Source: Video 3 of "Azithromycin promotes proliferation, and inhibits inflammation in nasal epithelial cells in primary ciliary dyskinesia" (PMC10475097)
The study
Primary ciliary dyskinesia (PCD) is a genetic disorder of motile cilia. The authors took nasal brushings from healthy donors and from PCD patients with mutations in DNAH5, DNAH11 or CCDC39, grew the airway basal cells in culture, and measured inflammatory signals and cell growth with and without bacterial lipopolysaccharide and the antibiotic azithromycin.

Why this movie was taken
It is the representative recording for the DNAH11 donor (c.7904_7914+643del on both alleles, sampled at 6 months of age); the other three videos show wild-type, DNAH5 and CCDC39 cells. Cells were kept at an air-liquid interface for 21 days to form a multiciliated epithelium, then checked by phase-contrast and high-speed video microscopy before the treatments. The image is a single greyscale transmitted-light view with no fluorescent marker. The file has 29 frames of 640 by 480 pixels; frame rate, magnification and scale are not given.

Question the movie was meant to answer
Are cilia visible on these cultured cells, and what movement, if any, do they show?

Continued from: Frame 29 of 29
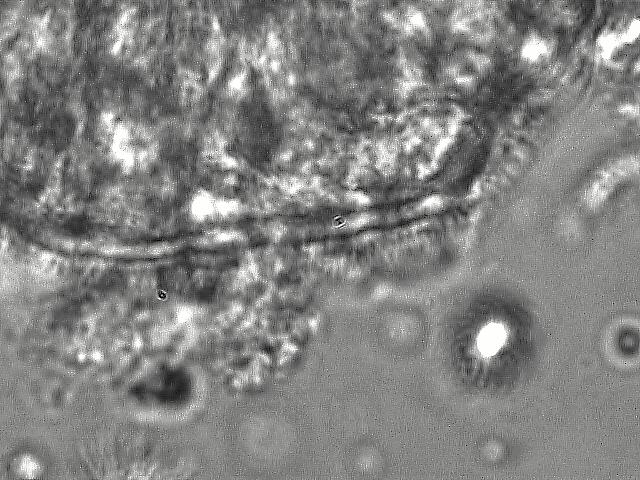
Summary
Airway basal cells from the DNAH11 donor had differentiated into epithelium bearing cilia. Fine shafts fringe the sheet's sloping shoulder, a palisade lies along its curved apical border, and a splayed fan probably belongs to a separate cell. In healthy cilia, dyneins slide microtubule doublets to bend the axoneme. Other work places the outer-arm defect of DNAH11 loss in the proximal cilium (PMC8435457); such cilia usually assemble but range from almost static to stiff or hyperkinetic (PMC7690114).

Times are frame numbers, because the frame rate is unknown. Once the jitter shared by tissue and most loose bodies is removed, the shoulder and palisade change in every frame interval, roughly two to four times as much as the cell interior. They do so even when the tissue is at rest (frames 2–3, 4–5, 11–12, 18–19, 24–25). The outer parts of the most mobile shoulder shafts swing by about a tenth to a sixth of the fringe's depth, while most bases stay nearly fixed. The fan hardly moves. Cell texture stays equally sharp, so focus does not explain the changes. Several small bodies wander slightly relative to the tissue, but no stream forms.

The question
Largely answered. Cilia are visible at the shoulder, palisade and fan. Shoulder and palisade cilia move: small, local, reversible bends with no wide, coordinated sweep and no visible transport. This favours weak, restricted active beating over complete stillness there, while the fan may be immotile. Palisade shafts near the shoulder take similar poses at frames 4, 11 and 19 and a contrasting pose at frame 15, a return every seven to eight frames; upper shoulder shafts may return in about four. The preparation jitters on a cycle of about seven frames, so these rhythms are less secure than the bending. Without a frame rate, I cannot give a beat frequency, say whether the twitching is fast or slow, or exclude aliasing. Active bending is inferred, since no ATP-depleted cells were filmed.

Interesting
1. The shoulder shafts move mostly in their outer parts over a steady cell border, and poses recur (frame 16 resembles frame 8; frame 28 resembles frame 24). Remaining dyneins may bend the outer axoneme while the proximal part, where DNAH11 normally acts, stays stiff; a fixed base alone would also give larger excursions toward the tip. I am fairly confident of the motion, less so of its cause. Tracing shaft curvature from base to tip at known high speed, in DNAH11-mutant and healthy cells, would test this.

2. Small loose bodies shift in different directions between frames 1 and 29; the two lowest move further from the epithelium while one nearer the curved border moves toward it. This suggests diffusion or uneven drift more than cilia-driven transport. The large body follows the tissue so closely that it is probably attached and cannot report flow. I am fairly confident of the displacements, less so of their cause. Tracking beads at increasing distances from live and ATP-depleted epithelium would separate these.

3. The fan's filaments look longer and more widely splayed than the palisade and hold their pose while the other cilia twitch. Cells from one donor could differ in residual motility, or the fan could belong to a damaged or shed cell or lie at another depth. Confidence is moderate that it is stiller, low for the reason. Viability dye with high-speed imaging of many cells, followed by staining for acetylated tubulin and outer-arm dyneins, would test it.

